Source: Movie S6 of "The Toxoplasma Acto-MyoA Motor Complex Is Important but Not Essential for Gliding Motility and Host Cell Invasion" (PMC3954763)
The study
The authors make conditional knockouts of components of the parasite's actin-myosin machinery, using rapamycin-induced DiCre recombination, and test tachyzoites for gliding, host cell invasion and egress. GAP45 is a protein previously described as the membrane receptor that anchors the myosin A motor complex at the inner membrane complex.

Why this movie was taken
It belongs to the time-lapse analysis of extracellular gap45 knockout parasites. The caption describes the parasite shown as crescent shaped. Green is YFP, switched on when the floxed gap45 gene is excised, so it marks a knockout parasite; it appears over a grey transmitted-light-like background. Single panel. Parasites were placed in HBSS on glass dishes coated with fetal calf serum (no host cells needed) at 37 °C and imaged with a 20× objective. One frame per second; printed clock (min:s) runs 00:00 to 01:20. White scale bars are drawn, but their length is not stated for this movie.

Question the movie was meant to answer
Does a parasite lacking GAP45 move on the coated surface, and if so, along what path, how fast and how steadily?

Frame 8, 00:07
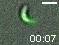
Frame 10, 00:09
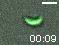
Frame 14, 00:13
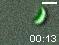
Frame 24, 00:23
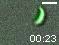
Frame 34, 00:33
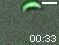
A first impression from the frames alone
A gap45-excised parasite glides at wild-type speed between stalls instead of slowly throughout. Seen: the parasite follows its own curve through about three and a half counterclockwise turns. It alternates near-complete stops (about 00:15-00:27, 00:36-00:41, 00:56-00:59, 01:15) with bursts of more than half a body length in one second. The same tip leads throughout. On the implied 5 µm bar, bursts reach about 3-4 µm/s and the mean is about 1 µm/s. Known: GAP45 was described as the anchor for the myosin A motor, so its loss was expected to remove traction, not to leave peak speed intact. Inference: what is lost or unstable may be engagement or attachment rather than motor speed. Residual GAP45, another anchor such as GAP70, or another mechanism could supply the force. Wild-type parasites also pause, so stop-and-go alone is not a mutant trait.

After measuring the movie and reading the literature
Parasite lacking GAP45 glides in bursts, pauses
One crescent-shaped Toxoplasma parasite whose gene for the supposed motor anchor GAP45 was removed circles in brief fast bursts between pauses; one control parasite also pauses but is faster once moving, and the paper already says such mutants glide almost normally.

What cannot be tested comes first. The causal reading needs many tracked parasites per genotype, GAP45 and myosin staining of the tracked cell, and an attachment measurement. The files offer one cell per category. The single speed comparison that can be made went against 'wild-type speed'.

What is seen: one YFP-positive crescent turns counterclockwise for about 3.5 turns, same end in front. It pauses for about 12, 6 and 4 s, and 9 of 78 one-second steps exceed 2 um, the largest 3.25 um or 0.55 body length. The scale rests on an inferred 5 um bar that agrees with the pixel size of the wild-type movie.

The bursts are not missing frames. In all nine large steps the YFP and grey images are displaced from each other by 1-2.2 um; before slow steps the median is 0.13 um, with three exceptions of 0.6-0.7 um. One splice exists: frame 71 copies frame 61, so 01:10 is lost.

The wild-type cell in S1 also stops, between and after its runs. Once moving it is faster: mean 2.2-2.3 against 1.5 um/s, best ten seconds 3.0-3.2 against 1.74, peak 4.6 against 3.25, 28 of 47 moving steps above 2 um/s against 9 of 38. Two measurements favour the first reader. The mutant is shorter, so per body length the gap is small (0.262 against 0.304 per second). Within wild type's active run it stalls in 17% of steps, against 35% for the mutant; over the whole wild-type movie the figure is 63%. The spherical gap45 knockout in S7 never exceeds 1.41 um/s, so fast bursts appear in one of two gap45 knockout cells.

The source paper already states that less deformed gap45 knockouts glide 'almost like control parasites' and cites this movie, while Fig 5F shows the average of 19 reduced to about 0.5 um/s. Only the burst/stall split of one cell remains. The attachment idea is published for mlc1 and act1 knockouts (PMC5242020).

The source of force is untested. GAP45 was undetectable in the knockout vacuole shown, GAP70 or GAP80 could hold some motor, and Fig S1 cannot reveal a small apical myosin A pool because the antibody has apical background in myoA knockouts. My reading, inferred: ordinary stop-and-go gliding by a mildly affected knockout, slower in sustained speed than the wild-type example. Low interest.

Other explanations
1. Engagement/attachment lost, motor speed intact (first reader). For: peaks to 3.25 um/s; S6 stalls 35% against 17% in S1's active run; per body length the speeds are close (0.262 against 0.304); mlc1 and act1 cKO keep 3D instantaneous speed but move less often and hold poorly under flow (PMC5242020). Against: moving-phase speed in um/s also lower; whole-movie S1 stalls more (63%). Attachment untested. About 30%, not exclusive of the main account.
2. Residual GAP45 in this cell. For: YFP reports excision, not protein; crescent shape might mean less depletion (inference). Against: GAP45 not detected in the KO vacuole shown in Fig 1A; faint 72 h blot signal ascribed by the authors to <10% YFP-negative parasites. Cell not stained. About 25%.
3. GAP70 or GAP80 as substitute anchor. For: GAP70 recruits MyoA at the apical cap; extra GAP70/GAP80 partly rescues GAP45 loss; removing GAP80 too lowers invasion a further 50%. Against: MyoA and MLC1 reported cytosolic whatever the shape. Fig S1 cannot settle it: its caption says the MyoA antibody gives background concentrated apically even in myoA KO, so a small apical pool in gap45 KO cannot be read. About 30%.
4. Dropped/duplicated frames. Against: one exact duplicate only (61/71); channel offset is large in 9 of 9 steps >2 um. Excluded apart from frame 71.
5. Drift, flow or swinging of a tethered cell. Against: about 3.5 turns along its own curve, same tip leading. Under 3%.

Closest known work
Nearest: PMC3954763 (source, passages read): already reports near-control gliding of crescent gap45 KO, citing this movie. Left over: only the split of one cell's motion into bursts and stalls.
PMC5242020 (opened): same idea as the first reader's inference, for mlc1 and act1 cKO: fewer moving, shorter displacement, 3D instantaneous speed unaffected, relatively normal 2D circular gliding, poor attachment under flow. Differs in genes; no gap45 kinetics in the passages read.
PMC8265671 (opened): MLC1 mutants that cannot bind GAP45 have near-normal motility including mean and maximum speed; GAP45 itself is present.
PMC4231161 (opened): GAP70/GAP80 can partly replace GAP45; calls motility severely compromised in GAP45-iKO, which conflicts with the source.
PMC4742064 (opened): repeats cytosolic MyoA/MLC1 in gap45 KO; no gliding kinetics in passages read.
PMC11631758, PMC4711953: listings only.

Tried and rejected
First S1 tracking gave false steps up to 11.8 um/s; redone with tighter box and area filter, top steps checked by eye. S2 after frame 430 contaminated by a second cell, excluded. Three segmentations gave the same order S1 > S6 > S7; arc correction did too. Stall thresholds 0.2-0.4 um/s: S6 27-44%, S1 active run 12-19%, whole S1 58-64%, so the stall verdict depends on the window. S1's active window was chosen by me after seeing the track. Offset slope about 0.5 was not turned into a sub-second speed because the channel delay is unknown. A check search returned nothing relevant.

